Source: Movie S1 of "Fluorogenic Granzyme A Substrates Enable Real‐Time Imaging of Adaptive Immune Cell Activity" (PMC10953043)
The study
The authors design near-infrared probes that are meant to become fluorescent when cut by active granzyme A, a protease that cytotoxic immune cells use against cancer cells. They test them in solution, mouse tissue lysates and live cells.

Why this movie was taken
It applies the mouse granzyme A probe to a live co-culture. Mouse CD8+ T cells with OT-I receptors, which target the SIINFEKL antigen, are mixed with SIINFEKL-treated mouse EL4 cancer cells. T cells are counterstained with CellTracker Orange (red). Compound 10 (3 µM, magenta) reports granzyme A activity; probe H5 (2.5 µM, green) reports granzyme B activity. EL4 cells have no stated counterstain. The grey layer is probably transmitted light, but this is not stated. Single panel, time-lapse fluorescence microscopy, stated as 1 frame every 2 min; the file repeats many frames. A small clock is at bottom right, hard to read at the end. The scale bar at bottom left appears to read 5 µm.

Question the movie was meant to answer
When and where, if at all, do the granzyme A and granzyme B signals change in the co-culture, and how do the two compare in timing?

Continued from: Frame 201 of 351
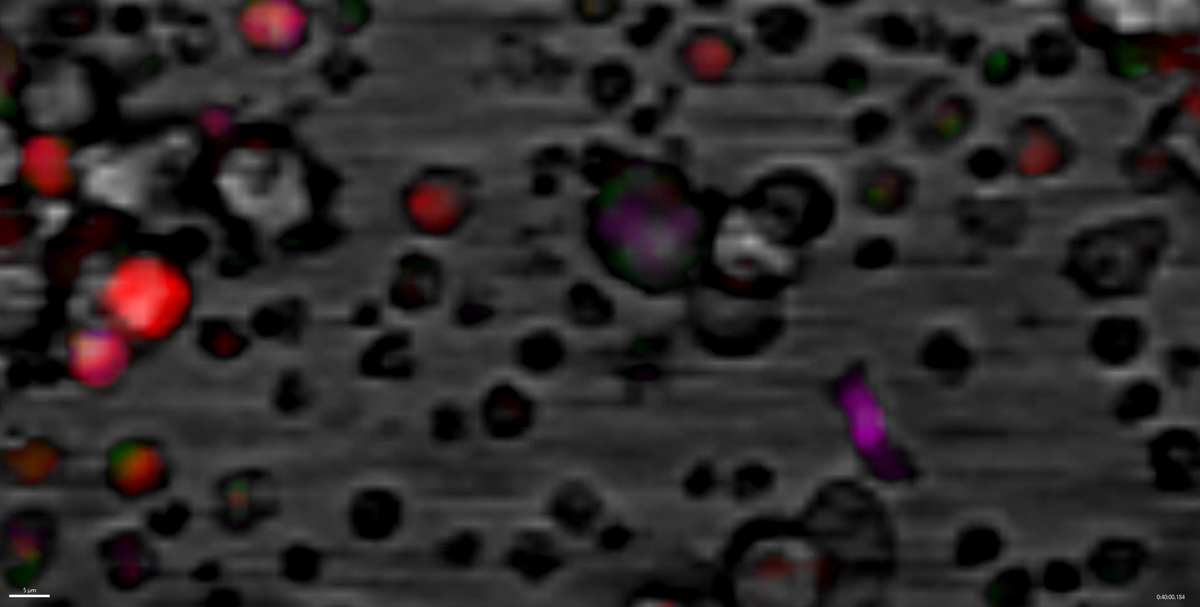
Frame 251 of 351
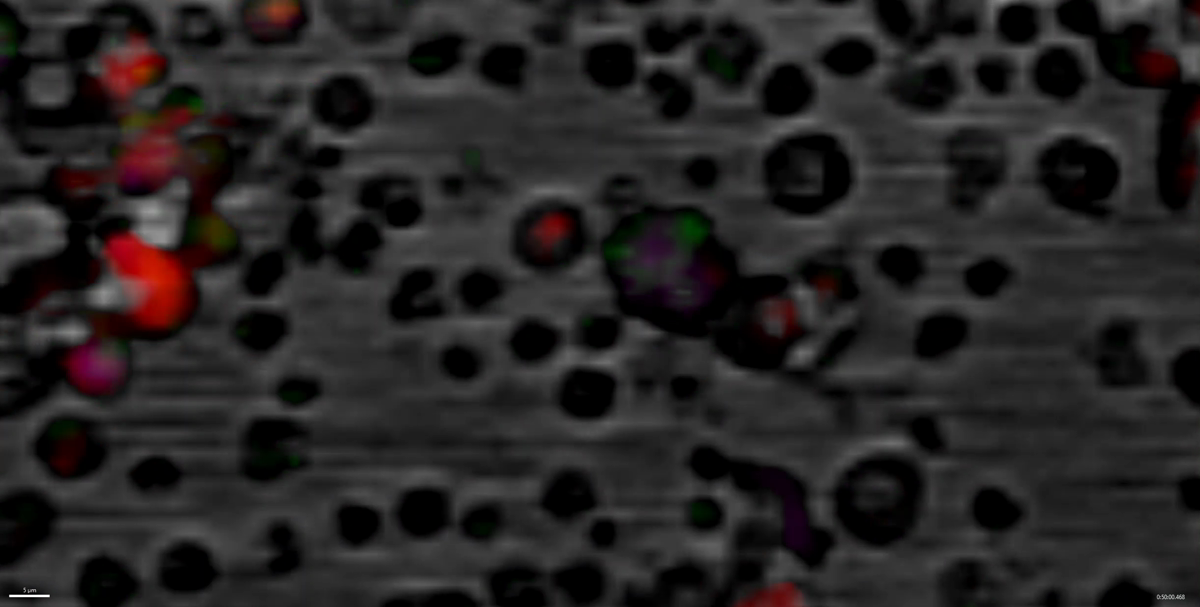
Granzyme B signal makes its clearest rise so far in the probable EL4 target, about doubling between 44 and 48 min, but does not hold. From 42 to 44 min H5 looks more prominent mainly because compound 10 has dimmed; H5 then brightens at 46 min and at 48 min forms a horseshoe around a darker interior. Compound 10 stands out alone only at one edge then, but it has not fallen over this rise and probably lies under the pale H5 region. The dark area could be a nucleus excluding the product, though nothing marks one. By 50 min both signals drop, H5 more, leaving patches mostly near the rim and compound 10 the more visible. The rise over two time points fits granzyme B cleavage. Its loss in 2 min does not; the surrounding bodies keep their contrast, so the cell turning or shifting in depth, or losing probe, is more likely than a refocus of the whole field.

The target's edge is lumpier at 50 min, without clear blebs. A CellTracker-positive cell has come close but remains separated by a gap; another lies within the adjoining group, so delivery from there is possible but unproven.

In the cluster, several T cells gather among unlabelled cells from 44 min. By 50 min the bright one curves around a small unlabelled body, probably crawling or forming a contact. Small H5 patches lie between these cells, so their owner is unclear.

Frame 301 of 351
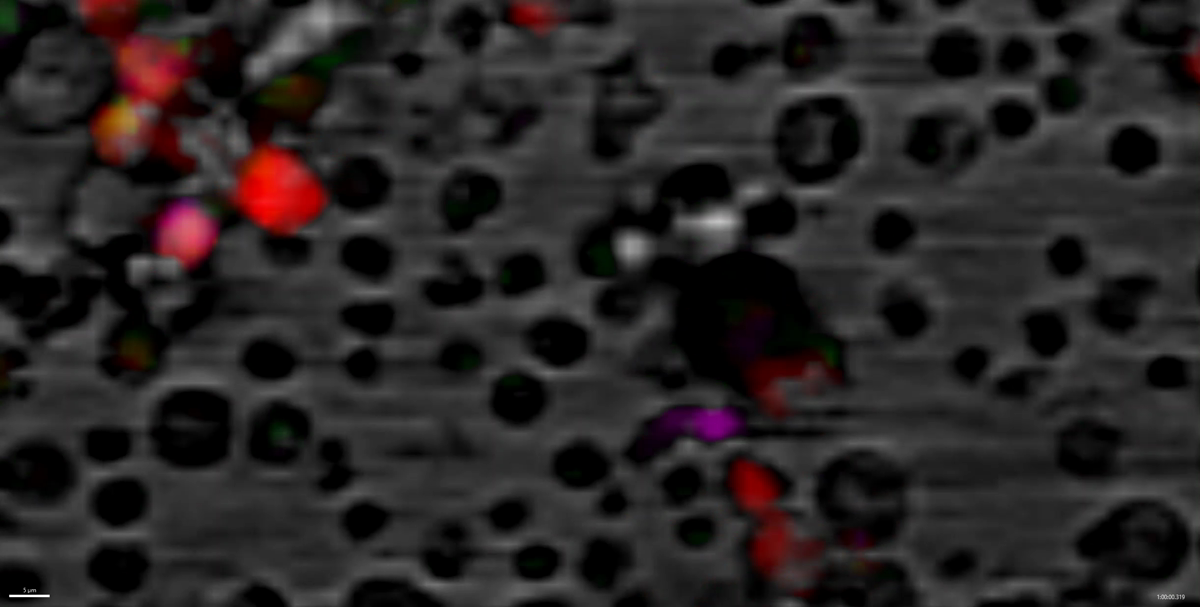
The probable EL4 target holds both granzyme signals from 52 to 58 min, gains a CellTracker-positive contact, then nearly loses both. A small CellTracker-positive body, probably a T cell or fragment, nears its flank at 54 min and touches by 56 min. At 58 min the probes lie in adjoining zones, with H5 stronger than at 56 min and compound 10 locally brighter, so neither leads. This order could fit delivery, but both signals were already present, and similar pairing at 32 min had no clear T-cell contact.

By 60 min a larger, dark body occupies the site, with ragged CellTracker signal along its edge and only traces of either probe. The target may have lysed and leaked its products, moved over its neighbour, or shifted in depth; its identity is now uncertain. The rod gains compound 10 at once, but a ringed neighbour and the small bodies keep their contrast, so a refocus of the whole field is unlikely.

Elsewhere, a bright T cell stays pressed to a larger, dimly CellTracker-positive cell from 52 through 60 min, a longer visible contact than any made on the target, without clear probe signal in the partner. In the cluster, the small compound 10-positive T cell brightens by 56 min and stays bright, fitting granzyme A activity within T cells, although its CellTracker rises too. The bright T cell rounds up and moves on, so its earlier curve was probably crawling.

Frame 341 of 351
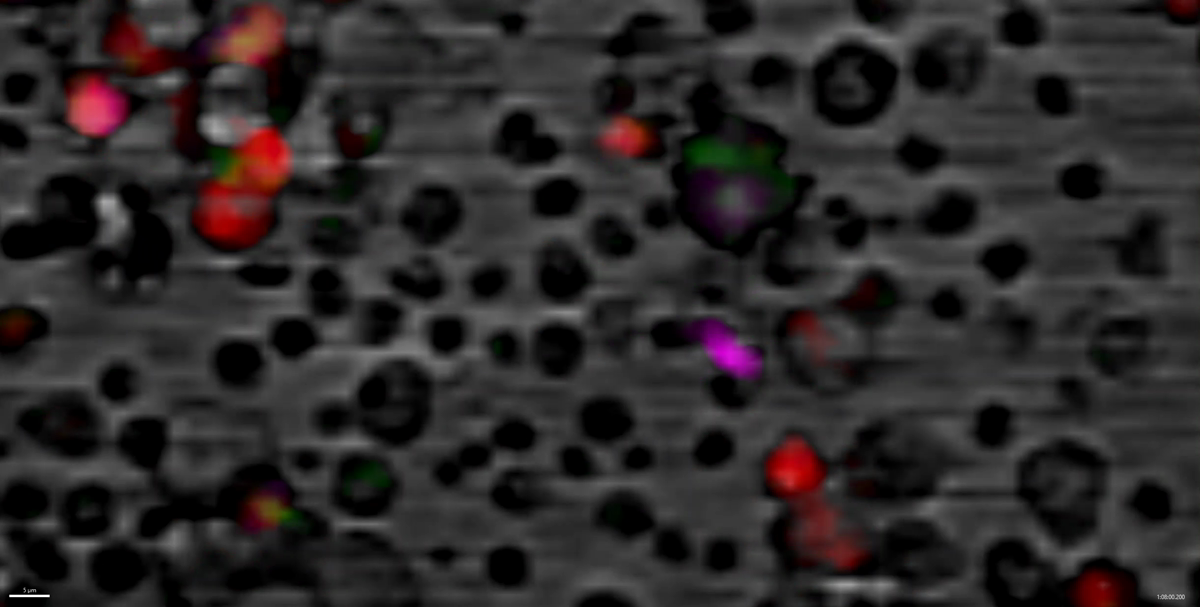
The probable EL4 target shows both granzyme signals again from 62 to 68 min, at close to their levels before the 60-min gap. If it is the same cell, products of both granzymes were retained, which argues against lysis at 60 min and favours displacement or a shift in depth. It resumes the paired signal first seen at 30 min. Compound 10 is somewhat stronger at 62 min beside an H5 patch, then the two occupy adjoining, overlapping zones that change sides. That fits retained products in a turning cell, and neither granzyme leads.

The dim CellTracker-positive body at its flank separates by 64 min as a rounded cell, while a brighter small T cell approaches from the opposite side. It lies against or very near the target at 64–66 min, then a gap opens by 68 min. Both signals precede this encounter, so it did not start them. The target's edge stays lobed from 64 min, making apoptotic blebbing more plausible, though adjoining particles could contribute.

The other T cell stays beside its dim CellTracker-positive partner through 68 min, about 16 min in all, and still neither lights up clearly in either probe. In the cluster, a compound 10-positive T cell remains bright to 64 min, then leaves that spot; unlabelled neighbours still show no clear signal.

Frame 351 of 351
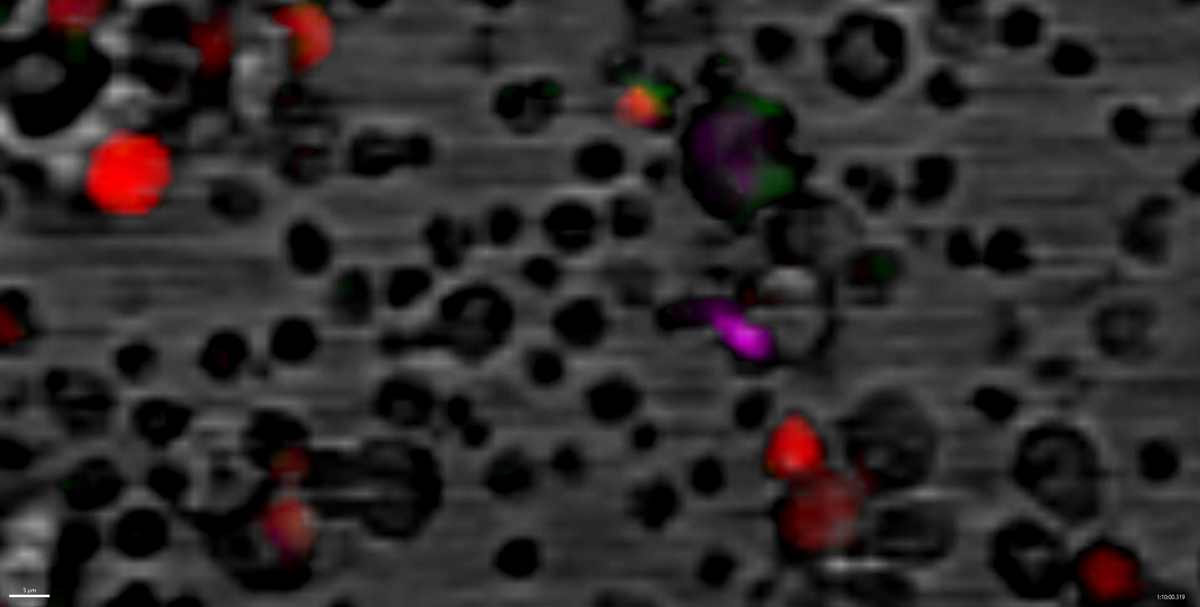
The probable EL4 target keeps both granzyme signals at 70 min, so apart from the gap at 60 min they have been present together since 30 min. Compound 10 fills much of the cell body, though dimly, while H5 has moved from a broad cap to patches along one flank. This repositioning without a joint rise fits retained products in a turning cell better than a new burst of cleavage. The edge remains lobed, but without distinct blebs or collapse, so death is unproven.

The small T cell stays separated from the target by a gap. H5 now marks its target-facing side, perhaps granzyme B activity in its granules or an overlapping fragment, but not visible delivery. The other T cell is still beside its dim CellTracker-positive partner, with no clear probe signal in either.

The T-cell cluster has rearranged, leaving a large, rounded, bright T cell without clear compound 10 signal; whether it is an earlier member is uncertain. Over 70 min, both signals in this one target went from faint flickers to a lasting, roughly tenfold higher level. Compound 10 was the first to spread, at 24 min, but both stepped up together at 30 min, so at most compound 10 leads by a few minutes, and no contact is securely tied to the step.

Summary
OT-I T cells recognise SIINFEKL on EL4 cells and, from other work, release perforin and granzymes at the contact. Cleavage by granzyme A or granzyme B should then switch on compound 10 or H5. Here T cells made mostly brief contacts with one large, probable EL4 target: one had left by 2 min, and another stayed from about 8 to 14 min. The target began with flickers of H5 and little compound 10. Compound 10 appeared alone from 12 to 16 min and spread through the cell at 24 min. After a low at 28 min, both probes stepped up together by 30 min, to about three times their 26-min level. They then stayed, overlapping, until 58 min, with H5 about doubling from 44 to 48 min before falling back. Both nearly vanished at 60 min, when the target's identity became uncertain, and were present together again from 62 to 70 min. Its edge became lobed, but death was not established. Another T cell stayed beside a dimly labelled partner from 52 to 70 min without clear probe signal, and unlabelled cells elsewhere also stayed dark.

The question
Partly. Both signals rise, mainly in one probable EL4 target and in some CellTracker-positive bodies. In the target, each climbs roughly tenfold from the first 10 min to the last 10 and, from 30 min, persists at every time point except 60. Compound 10 is the first to spread, at 24 min, but the large step is shared at 30 min. Any granzyme A lead is therefore only minutes, and the two probes' display scales may not match. Later reversals of dominance are mostly modest changes in ratio, because overlapping probes blend and hide one another. The step comes about 16 min after the 8 to 14 min contact and while a small CellTracker-positive body lay at or near the target's edge, but neither is securely the cause. It also coincides with a focus shift: surrounding bodies turn from bright to dark between about 28 and 36 min. Focus alone does not readily explain signals that last to 58 min while that contrast stays steady. In earlier work with the same cell pair, H5 rose gradually inside EL4 targets as synapses formed, before a death dye (PMC9061857), which fits the trend here. One target without an inhibitor or antigen-free control cannot establish granzyme-specific activity.

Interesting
1. Several CellTracker-positive bodies carry compound 10 without visible target contact, clearly at 24 min. This could be granzyme A in T-cell granules, although probe trapping in acidic granules or CellTracker bleed-through could contribute. Many are only about 4 to 5 µm across, smaller than the 8 µm T cells, and they come and go between 16 and 40 min, so some may be fragments or cells cut by the focal plane. Confidence is moderate for the overlap, low for its cause. Granzyme A-deficient T cells, a granule marker and single-dye controls would test it.

2. The two probes occupy adjoining zones in the target at 32 min and partly separate regions at 70 min, but probably overlap through much of the interior between. Their products might collect in different organelles, or the zones might reflect movement between exposures or cells overlapping in depth. Confidence in separate compartments is low. Fast simultaneous three-dimensional imaging with organelle markers would test it.

3. A flexible rod, up to about 17 µm long, is strong in compound 10 but shows no clear H5. It could be a cell fragment with trypsin-like protease activity, or a fibre binding the probe. Confidence that it bends is high; that it cleaves the probe, low. It dims by 50 min and is bright again from 60 min, so its depth may matter. Protease inhibitors, an uncleavable probe, and DNA and membrane stains would help.

